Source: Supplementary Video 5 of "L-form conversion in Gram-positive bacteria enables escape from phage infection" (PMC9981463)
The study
The authors work with Gram-positive bacteria (Listeria monocytogenes and Enterococcus faecalis), their phages, and purified phage endolysins, which are enzymes that cut the peptidoglycan cell wall. They compare what happens to the bacteria in ordinary hypotonic medium and in osmoprotective medium containing succinate.

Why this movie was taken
It is the hypotonic condition for E. faecalis. Walled cells of the strain E. faecalis Rev, from a mid-exponential culture, were mixed with purified recombinant endolysin Ply007 (from the Enterococcus phage Efs7; about 1 µM), mounted immediately on standard hypotonic agar and filmed at 30 °C. Single panel, phase contrast, no fluorescent marker; walled cells are dark on a grey background at the start. The clock printed in the frames runs from 0.0 to 296.4 s over 229 frames, about 1.3 s apart. Scale bar 2 µm.

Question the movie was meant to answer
How do individual walled E. faecalis cells respond to the endolysin in hypotonic medium, and on what time scale?

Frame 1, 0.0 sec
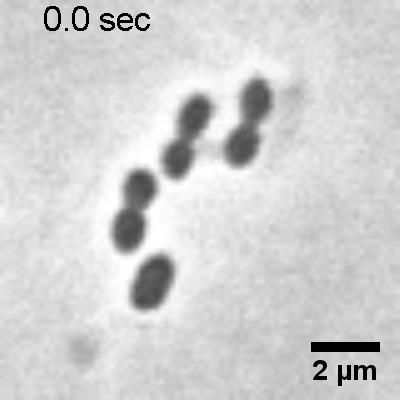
These are *Enterococcus faecalis* cells, ovoid cocci that divide in successive parallel planes and so often stay joined as pairs and short chains. Each cell's cytoplasm, crowded with protein, ribosomes and solutes, draws water in. In Gram-positive bacteria the resulting turgor typically reaches many atmospheres, and the thin membrane withstands it only because a thick, cross-linked peptidoglycan wall carries the load. During growth the cell's own hydrolases cut this wall under tight control, largely at the division site. Ply007 bypasses that control: added from outside, it cuts peptidoglycan directly, without phage infection. On hypotonic agar nothing offsets turgor, so the experiment asks how long a weakened wall can hold, and how it fails.

For now seven cells appear intact. Three constricted pairs and one longer ovoid cell, probably nearing division, have smooth outlines and are uniformly phase-dark, which indicates that they retain dense cytoplasm. No bulge or leak is evident. Enzyme was mixed in before mounting, so wall cutting has probably begun unseen, and zero on the clock is not zero exposure. The faint grey patches between two pairs and near the group's ends could be remnants of cells already lysed, or out-of-focus material; this frame cannot decide.

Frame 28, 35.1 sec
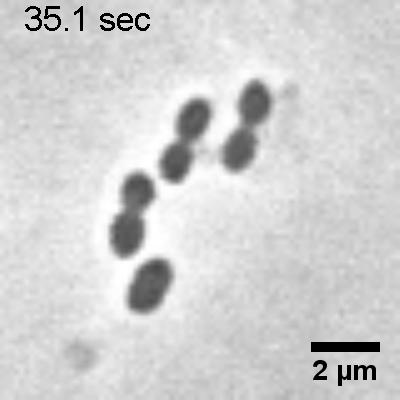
All seven cells still hold their turgor after 35 s on the clock: each stays phase-dark with a smooth ovoid outline, the pairs remain joined at their septa, and no cell bulges or loses its contents. The brief blurring near 5 s was a focus shift, and the slightly paler interiors now are too small a change to separate from focus, so I would not read them as swelling or leakage.

An intact outline does not mean an intact wall. Peptidoglycan is a multilayered, cross-linked mesh, so Ply007 can probably cut many bonds while the remaining strands share the load; failure should come only when some local patch can no longer bear it. Slow enzyme diffusion to the cells would give the same delay, and these images cannot separate the two. The faint patches persist, their origin still undecided.

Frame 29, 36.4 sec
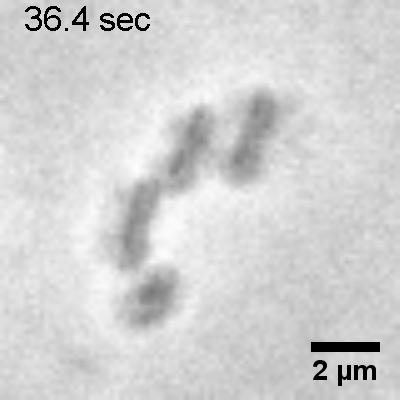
I would not read this as lysis: the *E. faecalis* cells have probably not changed state. All seven lose contrast and sharp outlines together within one 1.3 s interval, and the faint debris-like patch beyond the group fades with them, which points to lost focus. The apparent fusion of each pair into a rod fits this too, because blur hides the constriction at the septum; the cells have not rejoined.

Biology also argues against simultaneous bursting. Each wall should give way when its own weakest patch fails, and that moment depends on the cell's wall thickness, division stage and local Ply007 exposure, so neighbours would be expected to lyse at different times. A cell that burst would also probably leave a pale ghost beside neighbours that are still dark, and no such contrast between cells is visible. Still, a small bulge or leak could be hidden here, so whether turgor still holds must be judged once focus returns.

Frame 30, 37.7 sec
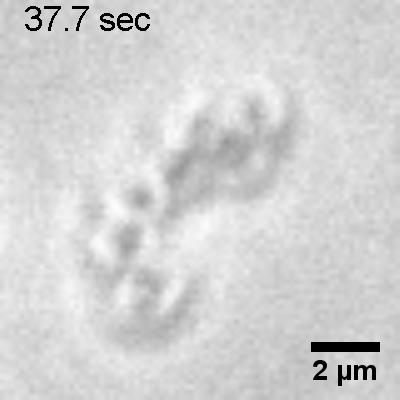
The *E. faecalis* cells give no trustworthy sign of lysis here. Focus has drifted further, so each cell is now replaced by bright and dark fringes, and the pale rings and broad grey crescents should not be read as ghosts, bulges or spilled cytoplasm. The whole group changes together while keeping its layout, which fits a focus shift better than seven walls failing within the same 1.3 s.

The pair next to the single longer cell now shows two separate dark centres, each with a pale surround, which supports the earlier view that its rod-like look was blur and that it is still two cells. Fringes this strong also suggest that at least some cells still hold dense, refractile cytoplasm, since an emptied cell would bend light only weakly. Ply007 is presumably still cutting peptidoglycan, and a single cell could have burst unseen; turgor can be judged only when sharp outlines return.

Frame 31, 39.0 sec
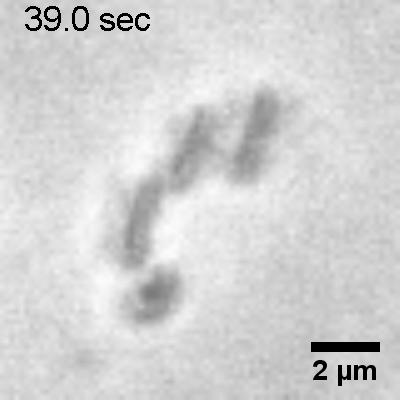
The *E. faecalis* cells came through the defocused interval without bursting as a group. With focus partly restored, three elongated dark bodies and the single ovoid cell are back in their original layout. Lysis is irreversible: a cell that had spilled its proteins and ribosomes could not turn phase-dark again 1.3 s later. The return of these bodies therefore supports reading the earlier rings and crescents as optical, and indicates that most, probably all, of the cells still hold dense cytoplasm behind a load-bearing wall.

Ply007 has presumably cut more peptidoglycan by now, but no wall has visibly given way. The pairs look like smooth rods only because residual blur again hides their septal constrictions. The single cell looks darkest, which may reflect its height in the focal plane rather than a different state. The faint grey shading alongside the neighbouring pair is too diffuse to call leakage, and a small bulge could still go unseen.

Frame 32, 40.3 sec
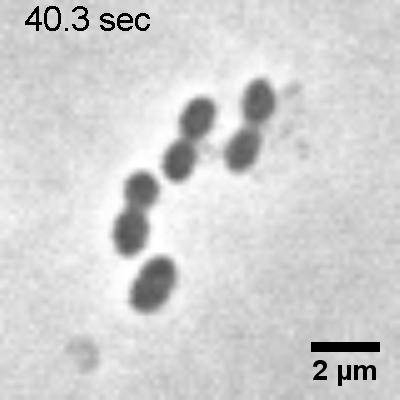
All seven *E. faecalis* cells are still intact at 40 s, which settles what the blurred frames could not: no wall failed during the focus excursion. Every cell is again evenly phase-dark with a sharp ovoid outline, so each keeps its dense cytoplasm, and the three pairs show their septal constrictions once more. The longer cell has a faint notch and a slightly paler band near its middle, consistent with a septum starting to form. It is no darker than its neighbours, so its earlier difference was focal.

Ply007 has presumably kept cutting, yet the remaining peptidoglycan still carries the turgor, with no bulge at septa or poles, where a weakened wall might be expected to give way. The pale patch beyond the single cell now resolves as a roughly cell-sized, incomplete ring in the same focal plane. That makes the remnant of a cell lysed before filming more plausible, though still unproven.

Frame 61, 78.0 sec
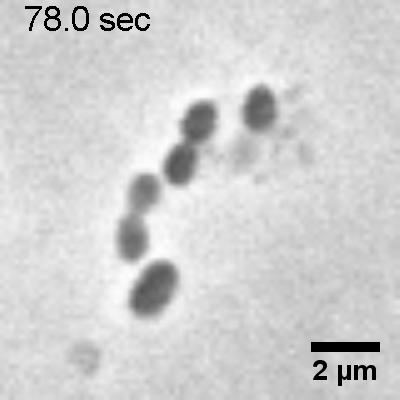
Ply007 has now broken the balance between wall and turgor, and the *E. faecalis* cells fail one by one. In the pair set beside the row, one sister began to deform at about 45-47 s, pulled away from the septal junction and by about 51 s had changed from an ovoid of roughly 1.4 by 0.8 µm to a near-sphere about 1 µm across, still phase-dark. Its estimated volume hardly changed, so it lost shape rather than swelled: the wall had probably lost the stiffness that keeps it ovoid, and pressure rounded the protoplast inside a softened wall or partly out of it. The sphere held for about 13 s, then lost some four-fifths of its density between 63.7 and 65.0 s, leaving a faint ghost: slow weakening, then abrupt rupture. Its sister is still dark, so the two compartments were evidently separate.

Both cells of the pair next to the longer cell narrowed from about 70 s, by roughly 15% at 73 s when they had barely paled, and by 78 s have lost about a quarter of their density while their neighbours stay dark, so this is leakage, not focus. Narrowing before paling suggests that a small breach relieved the pressure, letting the stretched wall recoil before the dense cytoplasm followed. Their near-simultaneous change suggests a shared breach at the septum, or cytoplasm still continuous through an unfinished one. The new ghost is about as dense as the older pale ring, which strengthens the case that the ring is a lysed cell.

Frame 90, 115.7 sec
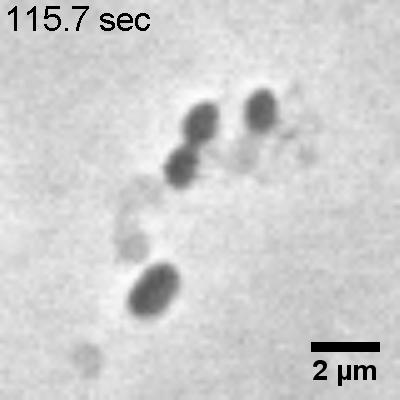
The leaking *E. faecalis* pair has emptied completely, but far more slowly than the first cell. Both sisters paled in step, were down to about half their density by 82 s and to about a fifth by 92-95 s, and then changed little: a loss spread over some 20 s, whereas the rounded cell emptied within 1.3 s. The slower loss fits cytoplasm escaping through a limited opening, with turgor spent early, as the narrowing before the paling already suggested.

As the cells shrank, faint material appeared along one flank of their junction by 84.5 s and now joins the two ghosts as a crescent. This strengthens the case for a breach at or near the septum, the material probably being extruded membrane and cytoplasm. The cell beside the longer one leaves the denser, rounder remnant, perhaps retained nucleoid or aggregated protein.

The four other cells, including one next to the ghosts, stay dark and ovoid. A neighbour's lysis has not triggered theirs; each wall still seems to fail on its own schedule.

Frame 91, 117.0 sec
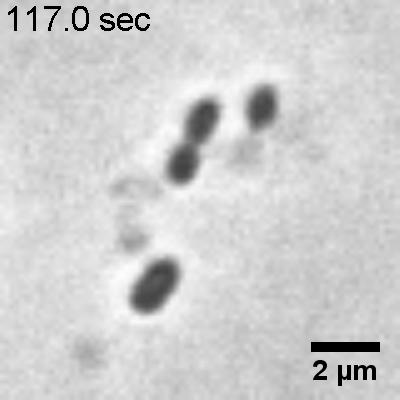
The four surviving *E. faecalis* cells do not visibly change state in this 1.3 s. All of them, including both sisters of the intact pair and the cell whose sister burst, look slightly darker and slimmer together, and the ghosts and debris soften at the same moment. That pattern fits a small focus shift. Four separately weakened walls would not be expected to shrink their cells in unison, and a leaking cell should pale, as the emptied pair did, rather than darken.

The survivors therefore still hold dense cytoplasm behind walls that Ply007 is presumably still thinning, and the intact pair keeps its septal constriction. The crescent between the two ghosts is harder to trace now, but the blur can account for that, so it is no evidence that the extruded material has dispersed. The paler centre of the longer cell is likewise too slight to call leakage or septum growth.

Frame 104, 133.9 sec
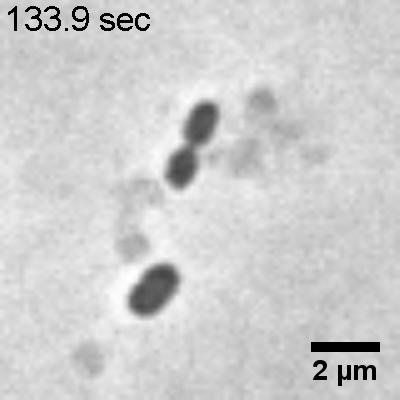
The *E. faecalis* cell whose sister burst first has now lysed too, about a minute later, consistent with the two having been separate compartments with separate fates. It was still dark and ovoid at 126.1 s and grey at 127.4 s: nearly half of its density went within that 1.3 s, and most of the rest faded over the next 6-7 s. The abrupt start resembles its sister's rupture, but without visible rounding beforehand: the wall apparently held the cell's shape until a local patch gave way, and turgor then drove the contents out. Unlike the leaking pair, it did not progressively narrow first.

The remnant is small and round and lies toward the pole away from the old septum. The breach was therefore probably at the septal end, though the opening itself is not seen. Faint material nearby is clearer now, but some was there before, so it cannot all be fresh spill.

Three cells remain dark: the joined pair and the longer cell, whose mid-cell notch shows again with better focus and need not mean division has advanced.

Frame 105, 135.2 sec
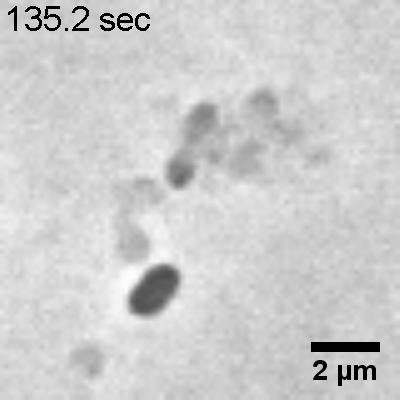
The joined *E. faecalis* sisters have burst together: both were fully dark at 133.9 s, and within 1.3 s each has lost about half of its density. The longer cell stays just as dark, so this is lysis, not focus.

The pattern points to the septum. Both cells have emptied most at the ends facing each other, while the remaining density sits toward their outer poles, especially in the cell nearer the older ghosts. New faint shading flanks the junction, beside a small spot that was already there. Ply007 had probably weakened wall shared by the sisters until one breach opened both compartments, or one cell's rupture immediately tore its neighbour's. Turgor then drove the contents out. This is the second pair to fail jointly, but much faster than the first, which suggests a wider opening.

No rounding or progressive narrowing came first, so the wall kept its shape almost until failure. Only the longer cell remains intact.

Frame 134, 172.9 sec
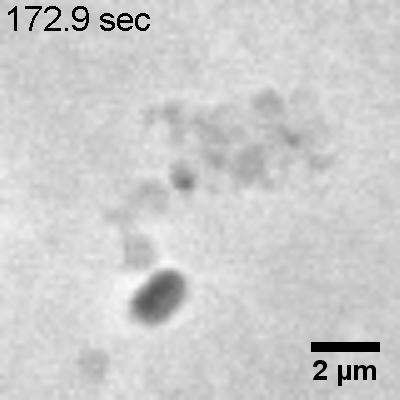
The joined *E. faecalis* sisters finish emptying. The one farther from the older ghosts of the leaking pair fades into faint debris by about 142 s, while its sister shrinks to a dense spot at its outer pole, perhaps condensed nucleoid or aggregated protein. Most of the density left after the first burst is gone within several seconds, probably as the remaining turgor is spent and loose cytoplasm disperses.

The last cell is still intact. It keeps a dark, crisp outline to about 148 s, and from 153 s looks softer-edged, paler along one long flank and without its mid-cell notch. This is more likely focus than a yielding wall: its overall darkness drops by only about 10%, its length and width stay within a few percent, so it does not swell, and the dense remnant nearby also softens. All four cells then intact paled by a similar amount between about 85 and 107 s and recovered. A cell that was leaking could not recover, and the earlier leaking pair narrowed as it paled, which this cell does not. Ply007 is presumably still thinning its wall, which continues to carry the turgor.

The older ghosts also look fainter and more ragged, but blur can explain much of that, so continued wall digestion is only a possibility.

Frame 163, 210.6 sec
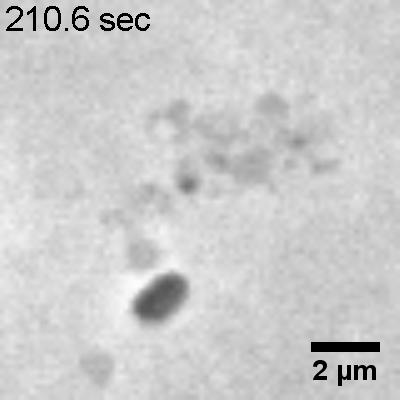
The last *E. faecalis* cell is still intact at 210.6 s, 75 s after its neighbours last burst. It is evenly phase-dark and clearly outlined again, with a hint of its mid-cell notch. Its paling deepened at 192.4 s as nearby remnants blurred too, then reversed by 204 s with its length and width essentially unchanged, which fits focus: lost cytoplasm could not have returned.

Its wall therefore still carries turgor, though Ply007 has presumably thinned it. Why it outlasts the others is a guess: a thicker wall, less enzyme reaching it, or the lack of a completed septum, the site where several pairs probably failed.

The lysed cells change little. Their faint ghosts and the small dense remnant stay in place, so what remains is probably not freely diffusing cytoplasm but membrane, wall fragments and condensed nucleoid or aggregated protein.

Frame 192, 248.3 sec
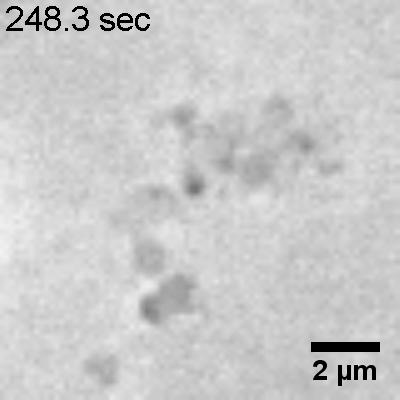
The last *E. faecalis* cell has now lysed, and it leaked rather than burst. Its turgor apparently failed first: between 218.4 and 223.6 s, while still phase-dark, it contracted by about 10% in both length and width, from roughly 1.7 by 1.05 µm to 1.55 by 0.95 µm, as a stretched wall would recoil once a small breach relieves the pressure. Focus also sharpened slightly then, but earlier focus shifts did not shrink it like this. From 224.9 s a faint wisp extended from the flank of one half, away from the adjacent ghost, and the cell paled, losing half its density by about 239 s and ending as a ragged grey remnant. Loss over roughly 20 s after a contraction repeats the course of the first leaking pair, so cytoplasm probably escaped through a limited opening in the Ply007-weakened wall.

As density fell, a two-lobed shape with a mid-cell waist became clear, and by 248.3 s the material on the flank formed a broad pale patch, probably extruded membrane and cytoplasm. This places the breach near mid-cell or along that half's side wall. Both halves paled together, consistent with a shared compartment, though the other pole keeps denser material.

All seven cells have now lysed, between about 64 and 245 s: the outcome is uniform, but timing and speed are individual.

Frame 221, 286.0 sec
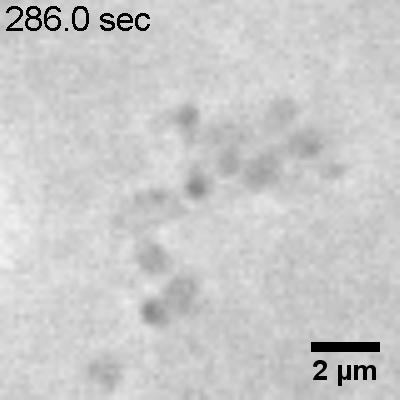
The last *E. faecalis* cell finishes emptying, and no intact cell is left. The half from which material spread keeps paling, mostly between 248 and 261 s, and the broad patch on its flank shrinks back to a faint, rounded ghost. The extruded cytoplasm has probably dispersed into the surrounding fluid. With turgor already spent, this late, slow loss is likely diffusion rather than pressure-driven outflow.

The opposite pole keeps a compact dense spot, now more distinct from the pale half, much like the one left by the burst sister nearby, which has lasted about 150 s. Such persistence argues against freely soluble cytoplasm and favours condensed nucleoid, aggregated protein or collapsed membrane, though phase contrast cannot tell which. A partly closed septum might also have helped retain it.

The older ghosts stay in place, and their softening near 279 s is focus. Without osmotic support, no cell here survives as a dense, wall-deficient sphere.

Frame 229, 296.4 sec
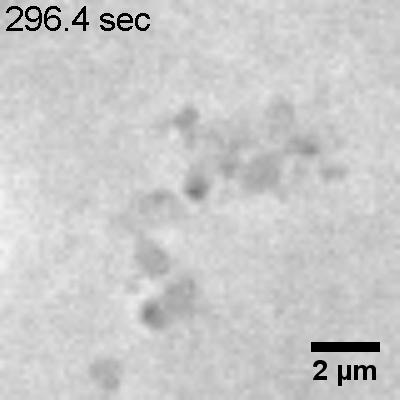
The lysed *E. faecalis* cells do not visibly change over the last 10 s. The pale ghosts, the compact spot at the last cell's outer pole and the one left by the burst sister all keep their places, and their small variations in shape and density come and go between frames. No remnant regains density, as expected once the membrane is breached: the cell cannot hold solutes, rebuild turgor or power repair. The lasting ghosts are probably collapsed membrane and undigested wall held against the agar.

Ply007 thus leaves the walls apparently sound for roughly the first 45 s of filming, then all seven cells fail separately or as pairs by about 240 s, each losing most of its contents within about 1 to 20 s. The long, variable step is therefore probably wall weakening, and turgor makes the end quick. This movie has no enzyme-free control, so attributing lysis to Ply007 rests on the experimental design.

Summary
Each *E. faecalis* cell's peptidoglycan wall holds turgor that the membrane alone could not withstand. Ply007 cuts this wall from outside, and hypotonic agar offers no osmotic support. All seven cells stayed phase-dark and ovoid for about the first 45 s; a focus excursion near 36-39 s changed nothing lasting. One cell then deformed from about 45-47 s, was nearly spherical by 51 s without a clear change in volume, and lost about four-fifths of its density between 63.7 and 65.0 s. A second pair narrowed from about 70 s, paled from about 73 s and had largely emptied by 92-96 s. The first cell's sister lysed abruptly at 126.1-127.4 s, and the joined pair burst between 133.9 and 135.2 s; both events were followed by several seconds of further fading. The last cell, apparently paler around 153-192 s because of focus, was intact until about 218 s. It then contracted by about 10% in length and width, leaked from about 225 s, had lost half its density by 239 s, and faded until about 261 s. Only faint ghosts and a few compact remnants persisted to 296.4 s. Progressive wall weakening probably set each delay, and turgor drove the abrupt ruptures.

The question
The movie answers clearly for these seven cells: all lysed within about 245 s on the clock, in five separate events. One became a dense sphere for about 13 s, but none persisted that way. Intact cells at 0.0 and 40.3 s, mixed survivors and ghosts at 117.0 s, one dark cell at 172.9 s and only remnants at 296.4 s show the sequence. Waits were about 1-4 min. Four cells failed abruptly, losing about half to four-fifths of their density within one 1.3 s interval; three leaked over roughly 20 s. It answers only partly on true time scale and cause. Exposure began before filming, enzyme arrival is unseen, wall cutting is inferred, and there is no enzyme-free control. In the study's companion movie in osmoprotective medium, a few cells also pale, but many extrude or round into dense bodies that remain at 858 s, which supports turgor as the cause of the final loss here.

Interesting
1. Two pairs failed jointly, while the third pair's sisters lysed about a minute apart. Septum completion may decide whether sisters share a breach, although a shared wall or adjacent tearing could also couple them. Confidence is moderate for the coupling, low for the cause. Membrane dye and photobleaching of cytoplasmic GFP across septa before lysis would test it.

2. Cells failed in different modes. The first rounded and then ruptured; three burst without rounding; three narrowed while still dark and then leaked slowly. Narrowing before paling suggests that a small breach relieved turgor and let the wall recoil first. In *Bacillus subtilis*, an endolysin makes holes 40-200 nm wide through which membrane protrudes while much of the wall remains (PMC5589764), a plausible parallel for the leaking cells. The modes are clear, though the narrowing is small and partly focus-sensitive; hole size is a guess. Faster imaging with wall and membrane labels, across succinate levels, could separate them.

3. Compact dense spots outlasted lysis, one at a burst sister's outer pole for about 160 s. They could be condensed nucleoid, aggregated protein or collapsed membrane. Persistence is well supported, identity is not. DNA and membrane dyes, plus DNase treatment after lysis, would help distinguish them.

